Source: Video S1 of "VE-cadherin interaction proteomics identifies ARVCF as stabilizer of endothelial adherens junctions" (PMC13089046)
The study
The authors look for proteins that bind VE-cadherin, the transmembrane adhesion protein of endothelial adherens junctions, and examine one of them, ARVCF, a catenin-family armadillo protein, in cultured human umbilical vein endothelial cells (HUVECs).

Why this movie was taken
It is part of the work on how ARVCF comes to be at cell-cell junctions. Live HUVECs overexpress GFP-ARVCF (green) and VE-cadherin-mCherry (magenta); overlap appears whitish. The paper says the cells are within an endothelial monolayer, so neighbours expressing little or no marker may be present but hard to see. Clone 75, an antibody that blocks homotypic binding between VE-cadherin extracellular domains, was added at t = 0 (12.5 µg/mL; "+ VEC blocking antibody" label). Single panel, widefield fluorescence, 30 s per frame, 121 frames; the printed clock runs from 00:00 to 01:00 (hours:minutes). No scale bar is visible in the frames supplied, and no untreated control is shown alongside.

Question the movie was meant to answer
Does the distribution of ARVCF in the cell depend on VE-cadherin adhesion, and what happens to both markers after the blocking antibody is added?

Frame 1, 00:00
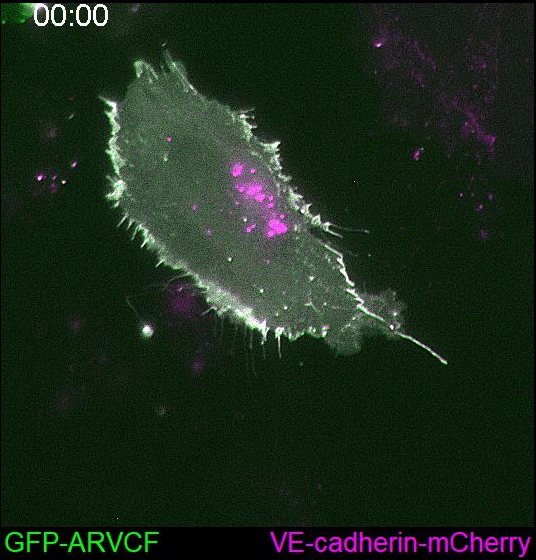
The system is an adherens junction between one bright HUVEC, expressing both markers, and immediate neighbours that are probably present but express too little to see. One dim neighbour is visible farther off beyond the right flank: it carries VE-cadherin in strands, little or no ARVCF, and does not touch the bright cell. VE-cadherin normally spans the membrane and binds VE-cadherin on the adjacent cell. Its tail recruits catenins: β- and α-catenin link it to actin, while p120-family proteins, to which ARVCF belongs, bind nearer the membrane and, in p120's case, restrain endocytosis. Clone 75 attacks only the extracellular bond, so it tests whether ARVCF's place at the junction depends on adhesion.

At time zero the junctions still appear engaged, and no antibody label is on the image. ARVCF and VE-cadherin are concentrated together along most of the cell margin, in serrated segments and short fingers pointing outward. Such shapes, in other endothelial work, mark junctions under actomyosin pull and remodelling, so this contact is probably dynamic rather than a settled, linear one. The thin process at one end also carries both proteins. Fainter signal from both across the cell body suggests a non-junctional pool, on the surface or, for ARVCF, also in the cytosol.

Clustered vesicles inside the cell carry VE-cadherin-mCherry with little ARVCF. They could be endosomes, lysosomes or secretory cargo; since mCherry survives acid that dims GFP, missing GFP there does not prove ARVCF has dissociated. Separate small puncta near the thin process carry both proteins, either on the surface or in vesicles that have kept ARVCF.

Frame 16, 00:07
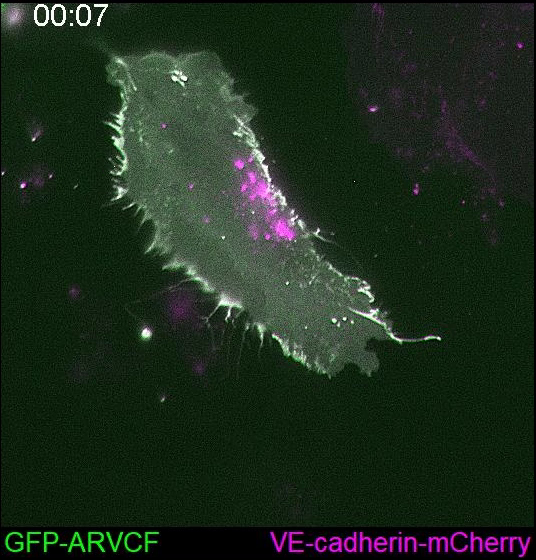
Over these seven minutes the cell remodels its junctions locally without losing them. At both ends it pushes out broad, smooth lamellipodia that carry only faint, diffuse ARVCF and VE-cadherin. At the upper end, the junctional fingers shorten as the lamellipodium advances past them, leaving a compact cluster of both proteins behind the new edge. That cluster may be old junction gathered on the surface or beginning to be internalised. In other endothelial work, Arp2/3-driven lamellipodia arise where junctional VE-cadherin is relatively sparse (PMC5738342), which fits here.

Along the flanks, the lower-left contact thins into separate peaks with concave membrane between them, probably anchored points under actomyosin tension, while the opposite contact flattens into a narrower line. ARVCF stays with VE-cadherin throughout, and the brightest parts of the edge dim slightly in both, so the two appear to rearrange as one complex. The VE-cadherin vesicles persist without a clear increase. No antibody label is on the image yet, so this is probably ordinary junction turnover and a baseline for what follows.

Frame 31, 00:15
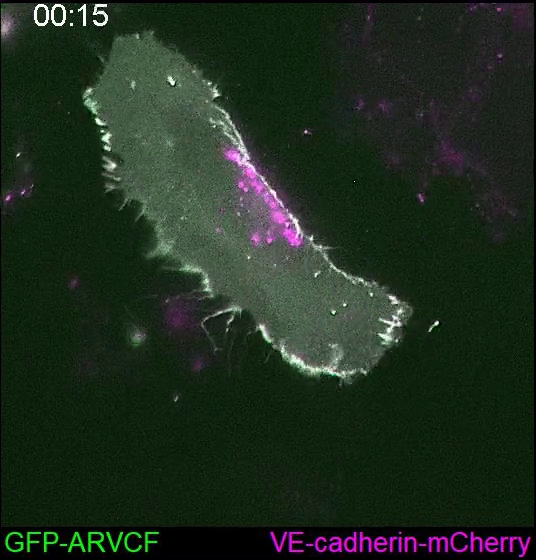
The cell is now losing long, continuous contact in some places while rebuilding it in others, so adhesion is being redistributed rather than collapsing. Along the upper left flank, the junction breaks into separate ARVCF- and VE-cadherin-rich patches, and the small patches just inside it fade. The opposite flank instead draws its ragged contact into a thin line, probably under actomyosin tension. The upper lamellipodium keeps advancing with little of either protein at its edge. Behind it, the cluster left by the old fingers condenses from several grains into one compact body carrying both proteins.

At the lower end, the membrane spreads around the long process. The visible connection to its tip disappears late in the interval, leaving a remnant that holds both markers; a neighbour may have gripped it, though a very thin tether could remain. Both proteins also line the lower edge, where a bare lamellipodium had been, suggesting new contact or a membrane fold.

ARVCF still follows VE-cadherin at the membrane. The VE-cadherin vesicles crowd along the flank without clearly increasing, so large-scale internalisation is not evident. The antibody label is still absent, so this rearrangement is probably ordinary remodelling.

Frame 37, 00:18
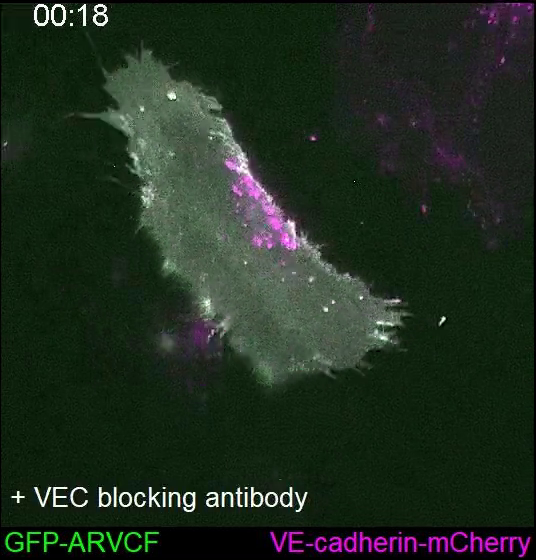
The blocking antibody now appears to be breaking the junctions. Its label first appears just after 00:15, together with a step in sharpness and brightness that suggests refocusing.

For about a minute after the label appears, the contacts hold. They begin to dim at 00:17; then, between 00:17 and 00:18, the cell draws in its upper end and whole left flank, leaving thin processes that look like retraction fibres. The lower junctional line disappears, and the opposite line becomes ragged. Clone 75 probably prevents VE-cadherin from re-forming bonds, so existing actomyosin tension pulls the margin inward.

ARVCF and VE-cadherin are lost from these contacts in step: relative to the cell interior, both fall at the margin from about 1.2 to 0.9 by 00:18. They persist together in fingers at the right end and in small patches. This suggests that adhesion concentrates the complex at junctions, with both proteins probably dispersing over the membrane when it fails. The VE-cadherin vesicles do not clearly increase, so rapid bulk endocytosis is not evident. Part of the lower-left margin has lost focus, which exaggerates the loss there.

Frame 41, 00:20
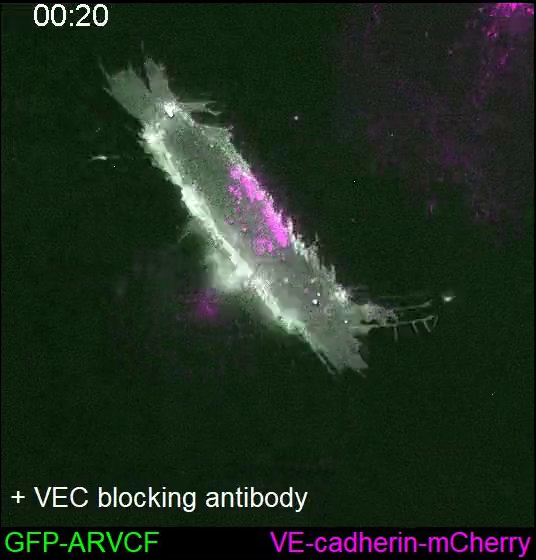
The cell is now contracting sideways, its left and lower margins sweeping toward the opposite flank slowly until about 00:19, then very fast. Actomyosin tension that neighbours had been resisting is probably pulling in membrane released by the block, though direct antibody-triggered contractile signalling is also possible. Some attachments still hold: the two ends remain spread, and at the right end the fingers stretch into long fibres while the cell margin around them withdraws. Their tips do not stay fixed but move outward, in the same direction as the remnant of the old process just beyond them, and by 00:20 the lowest fibre has sprouted bent side strands. A moving neighbour that still grips them is therefore a better guess than fixed matrix, although active extension of the tips is possible.

ARVCF and VE-cadherin brighten together in a thick band along the collapsed edge. This is probably folded, piled-up membrane and thicker cytoplasm rather than new adhesion; the adjoining blur suggests that the edge has lifted, and widefield imaging sums the added depth. The opposite flank keeps short spikes carrying both proteins, so separation is uneven. The VE-cadherin vesicles are packed closer, without a clear increase that would indicate bulk uptake.

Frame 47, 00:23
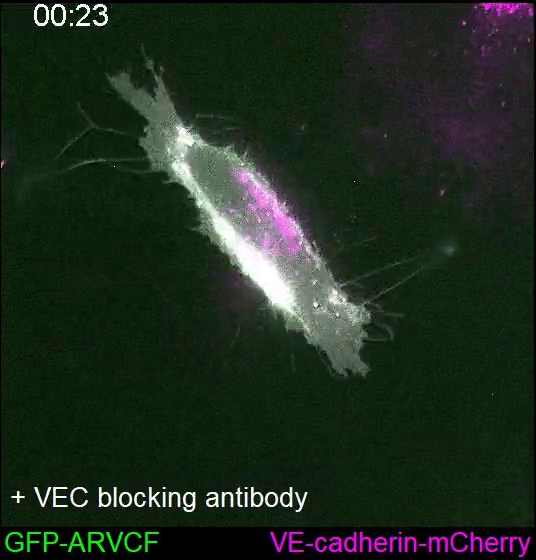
The collapse has mostly run its course, leaving a narrow cell held at its ends with about half its earlier footprint. The lifted left margin folds into the main band within about half a minute, then moves only slowly, so contractile tension is probably approaching balance with the remaining attachments. The upper end thins into two prongs and the lower end barely moves.

The opposite flank now yields too: its junction-like spikes shorten and the edge smooths. Long, partly branched fibres become visible beyond the left side, probably retraction fibres or membrane tethers, though refocusing may have revealed them. On the right, the remnant torn from the long process before the antibody swings away and out of focus between 00:20 and 00:22, and taut strands are then seen linking it to the cell. It is probably carried by a moving neighbour rather than held on fixed matrix. The dim neighbour changes over the same minutes: its VE-cadherin strands, sharp at the start, have blurred into a diffuse patch, perhaps because it too is losing contacts and thickening, although defocus contributes.

ARVCF still accompanies VE-cadherin in the band, which thickens and saturates; height and piled-up membrane probably explain this, so neither amount nor binding can be read there. The VE-cadherin vesicles show no clear increase.

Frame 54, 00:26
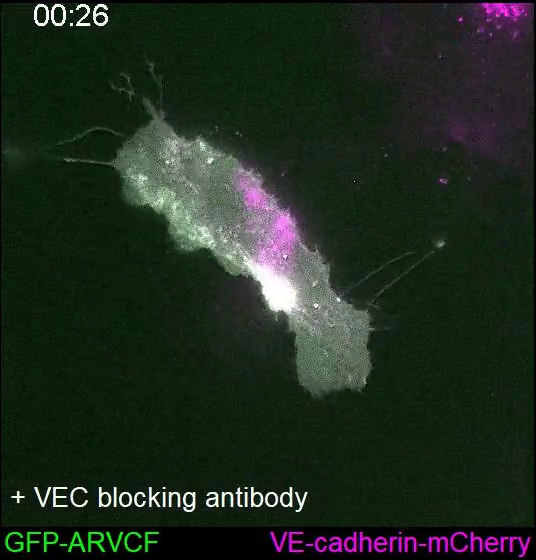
The cell switches from contraction to spreading. It changes little until about 00:24, then pushes a blurred, ruffled sheet out of the collapsed left flank and, from about 00:25, a smooth lamellipodium from its lower end. Losing its neighbours has probably relieved contact inhibition, letting Rac- and Arp2/3-driven actin growth outpace contraction; a rebound from contraction is also possible. The upper prongs still withdraw, leaving branched retraction fibres, so spreading is not uniform.

The bright band shortens from its upper end to a compact mass as the adjoining flank unfolds. This supports the earlier reading of piled-up membrane rather than adhesion. The opposite flank loses most of its remaining ARVCF- and VE-cadherin-rich line, and both proteins now look diffuse over much of the cell, as expected if adhesion holds them at junctions. The ruffles look relatively richer in ARVCF, perhaps a cytosolic contribution, though movement between channel exposures could mimic this. The VE-cadherin vesicles regroup without clearly increasing.

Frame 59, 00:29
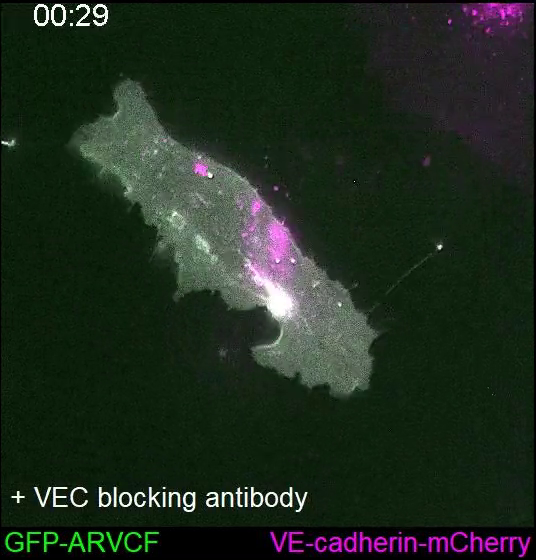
The cell keeps spreading, then begins to retract locally. Until about 00:28, actin-driven protrusion flattens the ruffled left flank into a smooth lamellipodium, while a sheet from the upper end advances over the retraction fibres, which may serve as adhesive tracks. By 00:29 the left edge is ragged and both ends have concave notches, so contraction is probably pulling back between adhesive points.

ARVCF and VE-cadherin remain diffuse together over the expanded membrane. The thin lines at the concave edges probably mark folded or taut membrane, not restored junctions, since no partner cell is visible there. As the ruffles flatten, their relative ARVCF excess fades, which weakens a case for selective recruitment. Ring-like patches behind the edge may be collapsing ruffles or macropinocytic cups. The bright mass shrinks further, consistent with membrane unfolding.

One group of VE-cadherin vesicles separates and moves toward the upper end, suggesting redistribution without a clear overall increase. Outside the cell, fibre tips holding both proteins persist as their tethers thin or disappear.

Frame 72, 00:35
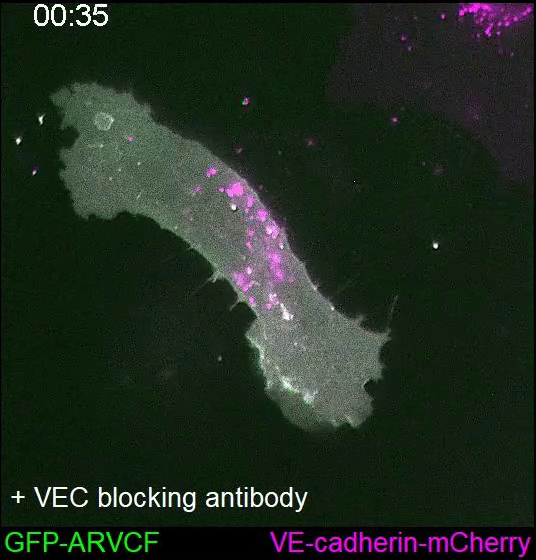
The cell resolves its mixed spreading and retraction into an elongated, two-ended shape. Its left flank draws in from about 00:30, and by 00:33 it is a smooth concave arc with a few retraction fibres, probably actomyosin tension spanning adhesive sites. Both ends spread, and the deep notch near the lower end fills by about 00:31, so Rac-driven protrusion probably now dominates at the ends.

No junctional line re-forms, and ARVCF and VE-cadherin stay diffuse together, consistent with adhesion being needed to concentrate them. The bright mass shrinks to a small patch as the cell flattens, further supporting folded membrane. New patches of both proteins just behind the lower edge, late in the interval, are probably ruffles. An upper ruffle resolves into a ring, possibly a macropinosome, so some bulk membrane uptake is plausible.

The VE-cadherin vesicles, briefly surrounding an oval clear zone that is probably the nucleus, spread into separate spots along the cell. Flattening makes them easier to resolve, so more spots need not mean more uptake. The right-hand tether fades, leaving its tip behind.

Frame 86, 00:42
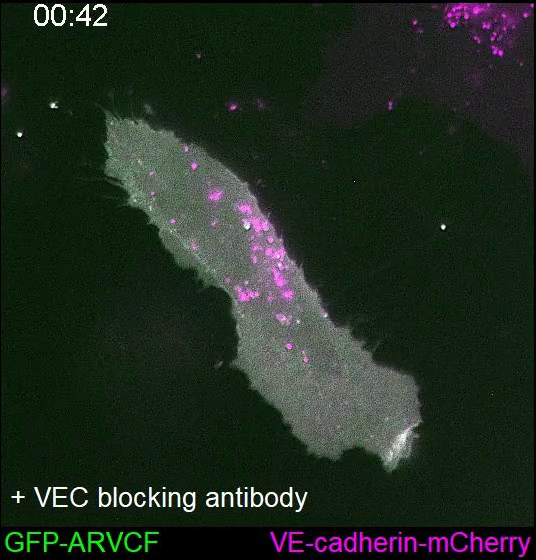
The cell turns its two-ended shape into directed movement. Its lower end advances first, until about 00:39, and its upper end then narrows and withdraws, leaving short retraction fibres, so the whole body shifts. Freed from neighbours, it probably has Rac-driven protrusion at the front and actomyosin contraction at the rear. The concave left flank holds until about 00:40, then fills with a small lamellipodium; the thin line of both proteins behind it probably marks the old edge or a fold.

The upper ring proves to be a vesicle rather than a surface fold. It shrinks slightly until 00:40, then within one 30-second frame collapses to a bright spot with a long, thin tubule running toward the cell body, about three ring diameters or more. By 00:42 it has broken into short strands. This is how macropinosomes resolve in other cells, where tubules return membrane to the surface (PMC8325962). Ring and tubule carry ARVCF and VE-cadherin together, so some of both proteins has probably been taken up and recycled in the same membrane.

The patches behind the lower edge disperse by 00:38, and a new one builds at the front into a bright fold by 00:42, probably stacked membrane, as no partner cell is visible. Elsewhere both proteins stay diffuse, and no junction re-forms. A few VE-cadherin vesicles move out toward each end without a clear overall increase.

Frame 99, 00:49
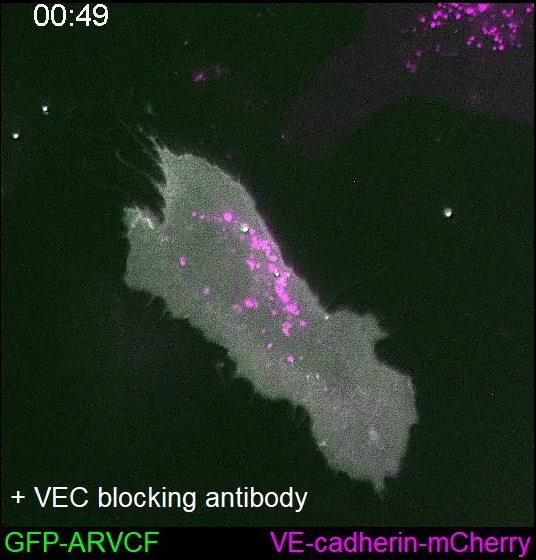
The cell loses most of its forward drive at the lower end. Its upper end keeps withdrawing, drawing out long retraction fibres from about 00:47, probably by actomyosin contraction at remaining adhesions. The lower end extends a little until about 00:44, then slips back to near its starting position, while the left flank now protrudes strongly. Its small lamellipodium ruffles along a folded rim at 00:46, then flattens into a broad lobe by 00:48 and ruffles again at its upper corner. Rac activity is probably spreading to new edge sites, so the "directed movement" of my last note was only partial.

The bright fold at the lower end disperses by about 00:47, supporting stacked membrane. A small ring remains in its place from about 00:46 to 00:48, perhaps another macropinosome. ARVCF and VE-cadherin brighten together only transiently in ruffles and otherwise stay diffuse. The VE-cadherin vesicles remain mostly along the right flank, without clear increase.

The dim neighbour, with VE-cadherin vesicles but no evident ARVCF, spreads a sheet toward the cell until about 00:45, then pauses; no contact is visible, so re-adhesion is not yet tested.

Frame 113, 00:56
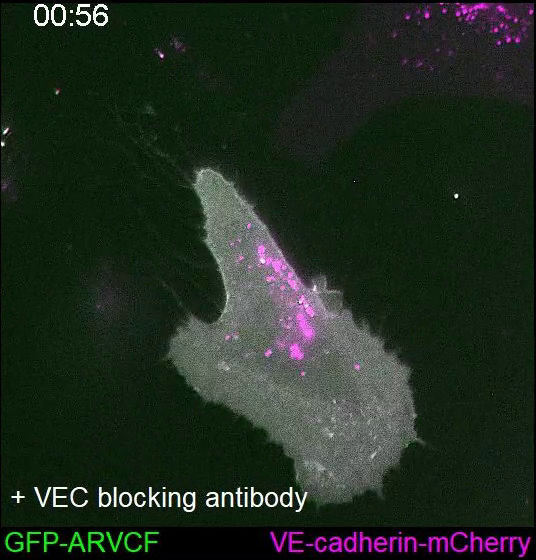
The cell regains a front and a rear, so the loss of polarity in my last note was temporary. The left lobe stops spreading and tapers to a point by 00:51. Between 00:52 and 00:53 it snaps inward, leaving retraction fibres, as if actomyosin tension had overcome its adhesions. By 00:55 the edge is a smooth concave arc, while the upper end has narrowed into a tail. Meanwhile the lower flanks spread into a broad fan, probably through Rac- and Arp2/3-driven actin growth, though its former tip pulls back slightly.

ARVCF and VE-cadherin brighten together where the lobe collapses, then fade to a thin line along the arc. With no visible partner there, this fits gathered or taut membrane. Patches in the fan and a late ruffle on the right flank carry both too. Elsewhere both stay diffuse, and no junction re-forms.

The VE-cadherin vesicles shift with the cell body toward the fan without clear increase. The neighbour's sheet still makes no visible contact, leaving re-adhesion untested.

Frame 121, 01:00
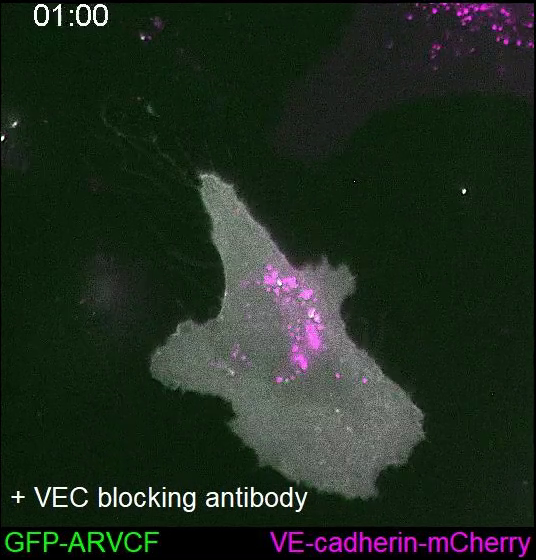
The cell spreads its protrusive activity over several edge sites again, so the polarity in my last note weakens. The ruffle on the right flank brightens for ARVCF and VE-cadherin together just after 00:56, then flattens into a small lobe by about 00:59. That sequence fits folded membrane unfolding over Rac- and Arp2/3-driven actin. The fan's left corner extends into a second lobe, while the tail narrows, probably by continued actomyosin contraction.

The patches in the fan largely disperse and the line along the arc fades, supporting folds rather than junctions. Most VE-cadherin vesicles leave the tail and gather centrally. A few bodies among them still carry ARVCF too. Such bodies were there long before, so this is a persisting minority rather than new uptake, and the total VE-cadherin vesicle signal remains close to its starting level.

No junction re-forms and no neighbour visibly touches the cell. About 45 minutes after the label appeared, both proteins remain diffuse together, consistent with adhesion concentrating ARVCF at junctions. Co-distribution does not prove binding, and re-adhesion remains untested.

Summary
VE-cadherin bonds between neighbouring endothelial cells hold catenin complexes at junctions and resist actomyosin tension. From 00:00 to 00:15, the cell remodels its margin, but ARVCF and VE-cadherin stay concentrated together in serrated contacts. The antibody label appears just after 00:15, so the background's t = 0 probably does not match clock zero.

Contacts hold for about a minute. Between 00:17 and 00:18 the left flank pulls away, and by 00:23 the cell has collapsed into a narrow strip with about half its footprint, probably because tension is no longer balanced across the junction. Both proteins leave the margin in step; the bright mass that forms is probably folded membrane. A dim neighbour's VE-cadherin strands blur over the same minutes and are gone by 00:29.

From about 00:24 the cell re-spreads, probably through Rac- and Arp2/3-driven actin growth, and the mass unfolds. From 00:35 to 01:00 it shifts position, with alternating lobes, ruffles and retracting tails. At 00:40 a ring-shaped vesicle carrying both proteins collapses into a long tubule. Both proteins otherwise remain diffuse, VE-cadherin vesicles show no bulk increase, and no junction visibly re-forms.

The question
The movie answers partly. ARVCF's concentration at the margin appears to depend on VE-cadherin adhesion: relative to the interior, both proteins fall together at the margin from about 1.2 to 0.9 by 00:18. They are still only about 0.8 at 00:42 and 01:00, although the cell has by then regained over 80% of its earlier area, so the narrow collapsed shape alone cannot explain the lasting loss. The bright mass at 00:26 is not good evidence of junctions.

The movie does not show whether ARVCF stays bound to VE-cadherin, because two diffuse signals overlap in widefield whether or not the proteins bind. Loss of adhesion and loss of contact come together, both proteins are overexpressed, and this is one cell. The pre-label period is a useful baseline, and in the paper's knockdown movie a junction between control-shRNA cells remains recognisable for over an hour while remodelling. Neither controls for antibody addition; control IgG and antibody washout are needed.

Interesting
1. The junctions fail abruptly after about a minute's delay. Bond loss may have to pass a threshold before stored tension tears the rest, or the antibody may trigger contraction. Confidence is high in the sequence, low in the cause. Blebbistatin or ROCK inhibition before antibody, with traction imaging, would help separate these.

2. A membrane remnant carrying both proteins, torn from the long process before the antibody, can be followed to 01:00. It swings away during the collapse, when nearby fibre tips also move outward, then drifts. An unseen neighbour may carry it; HUVECs can take up a partner's VE-cadherin with p120-catenin, a process that needs VE-cadherin bonds (PMC3946293). Confidence is high in the movement, low in its carrier. Labelling neighbours with another membrane marker would test transfer.

3. Three internal pools differ. The main VE-cadherin vesicles lack visible ARVCF throughout, a few compact bodies carry both from before the label onward, and the ring with its tubule carries both. ARVCF may leave older vesicles, or acid may dim GFP there, while younger macropinosomes probably keep both and recycle membrane. Confidence is high in the pattern, low in its cause. An acid-stable ARVCF tag, Rab5 and LAMP1 markers, and surface-labelled VE-cadherin would distinguish these.

